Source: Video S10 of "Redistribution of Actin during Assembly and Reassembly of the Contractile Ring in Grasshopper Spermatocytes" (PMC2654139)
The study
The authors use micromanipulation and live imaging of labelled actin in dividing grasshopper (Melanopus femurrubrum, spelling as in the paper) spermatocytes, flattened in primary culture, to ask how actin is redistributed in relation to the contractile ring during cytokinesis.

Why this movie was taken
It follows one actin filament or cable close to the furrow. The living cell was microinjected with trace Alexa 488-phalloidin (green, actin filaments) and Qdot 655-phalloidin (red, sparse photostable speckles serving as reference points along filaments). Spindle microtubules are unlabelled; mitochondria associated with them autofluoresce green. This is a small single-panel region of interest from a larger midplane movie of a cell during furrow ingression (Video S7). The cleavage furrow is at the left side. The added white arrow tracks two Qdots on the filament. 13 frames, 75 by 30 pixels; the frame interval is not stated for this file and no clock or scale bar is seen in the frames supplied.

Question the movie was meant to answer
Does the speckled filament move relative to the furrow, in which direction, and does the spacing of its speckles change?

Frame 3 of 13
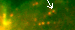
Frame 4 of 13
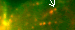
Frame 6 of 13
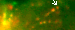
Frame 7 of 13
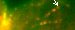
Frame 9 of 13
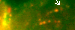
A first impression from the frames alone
A marginal Qdot pair appears to separate, unlike the constant-spacing arrowed pair. Seen: two neighbouring speckles lie about 3.5-4 pixels apart in frames 3-5. The speckles at the matching places are about 7 apart in frames 6-7 and 8-10 apart by frames 8-9. The outer one moves away from the furrow while the inner one stays or slips slightly back. The notes never discuss this pair, yet it is the clearest candidate for the spacing change the movie was made to look for. Inference: two filaments of a cortical bundle may slide apart, one filament may be severed and its pieces pulled apart, or the pair may sit across a zone of diverging cortical movement. Caveat: both dim around the frame 5-6 jump in spacing, so a swap to different speckles is possible.

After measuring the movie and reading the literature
Two actin markers part, for uncertain reasons
In one dividing grasshopper sperm-forming cell, two neighbouring marker spots on labelled actin appear to move apart over about half a minute, once, and the most ordinary account is that they sit on separately moving pieces of actin or that one spot was mistaken for another.

During furrow ingression some actin leaves the furrow of this spermatocyte, and the arrowed cable is the authors' example. I asked whether a second pair of Qdot speckles, nearer the margin, separates while the cable keeps its spacing. What cannot be settled comes first: this is one event in one cell, the identity of the speckles at the frame 5-6 jump is unproved, and no shared filament is shown.

The opening gap is seen. Fits put the spots 3.5-4.7 px apart in frames 3-5, about 7 px in frames 6-7 and 8-10 px in frames 8-9. The outer spot moves away from the furrow by about 5 px; the inner slips back about 2 px. Drift cannot explain it: the speckled row below keeps its spacings and the arrowed pair stays at 3.9-5.2 px through frame 8. S10 is an exact crop of Video S7, which adds history but no independent repeat.

That history changes the reading. Before frame 3 there is one bright, nearly stationary speckle followed for over 20 frames. A third, dimmer spot also lies beyond the outer one: two spots fit the outer blob better than one in all 7 frames 3-9, though barely at frame 6, and they travel outward together about 3-5 px apart. The inner may follow later, closing the gap from about 8 to 4 px by frame 12, on dim spots.

The simplest account is therefore overlapping actin structures moving separately. That is inferred; the cause of motion is untested. A swap is the main rival, because the middle spot halves in brightness at the jump. Green signal between the spots is near the top of the random range in frames 3-5 and within it afterwards, whereas the arrowed cable stands out, so neither joining nor severing of a filament is shown. Edge speckles do not diverge. The Methods note that Qdots aggregated, so a loosened aggregate is possible.

It is not demonstrably unusual. One census ranked it first of 252 windows, but under looser linking it is one of three comparable openings in 232 windows, and it drops out under other settings. Reversed and spliced controls give as many. S6 had no usable pairs and S5 decoded black.

The paper shows the pair, unmarked, in Fig. 6C without discussing it, and reports filaments moving both ways. Neighbouring speckles moving separately fit that account. The nearest other opened paper shows myosin-driven breakage in vitro, which is not seen here. Scale bars disagree twofold, so no speeds in microns are given.

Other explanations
(1) Speckle swap, about 28%: the middle speckle blinks or defocuses at frame 5-6 and the third is read as its continuation. FOR: inner-to-third gap already about 7.5-8.5 px in frames 3-5; brightness halves. AGAINST: two spots fit the outer blob in every frame 3-9; the third would have to move inward about 2 px; box signal falls only 3610 to 3207. (2) Two filaments sliding in one bundle, about 7%: not excluded; no bundle resolved. (3) Qdot aggregate coming apart or free Qdots, about 5%: FOR, Methods say the Qdots aggregated in the needle and the precursor is one bright spot; AGAINST, none measured. (4) One filament severed and pulled apart, about 4%: FOR, opening gap and falling green link; AGAINST, no break seen, joining never shown, gap may close. (5) Diverging cortical flow, about 4%: AGAINST, edge speckles get nearer, 25.4 to 21.1 px in frames 1-10. (6) Stretch or rotation out of focus, about 2%: untestable.

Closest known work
Nearest: PMC2654139 (source; opened): same cell, Qdot-speckled actin moving towards and away from the furrow with stable spacing. What is left as new is one unmarked pair whose apparent spacing changes. PMC3545444 (Vogel 2013; opened, passages): myosin filaments buckle and break membrane-bound actin in a reconstituted cortex; breakage is seen there, not here. By title and abstract only: PMC5117871 (cortical flow aligns actin in the C. elegans furrow), PMC5539652 (single-molecule speckle overview), PMC12305204 (uneven phalloidin labelling along filaments). No paper on a separating Qdot-actin pair in a dividing cell was found in the searches run.

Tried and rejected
Drift or jitter: rejected by reference pairs. Cropping or encoding artefact: rejected, S10 equals S7 outside the arrow. A static track at x 45 from S7 frame 70 is a separate edge speckle. The nearest-peak track of the arrowed pair in a check hopped to wrong spots and was replaced by a check. The idea that the event is exceptional was dropped: one census ranked it first of 252 windows, but a rerun found none above 2.5 px at 2.0 px linking (199 and 192 windows) and 3 at 2.5 px linking, where the pair is recovered with one cell mask and not the other. Openings over 3 px were 2 of 632 starts, time-reversed 3 of 625, splice nulls 1 of 574 and 4 of 545, so identity-free false links are as frequent. S5 could not be used (all pixels 0).

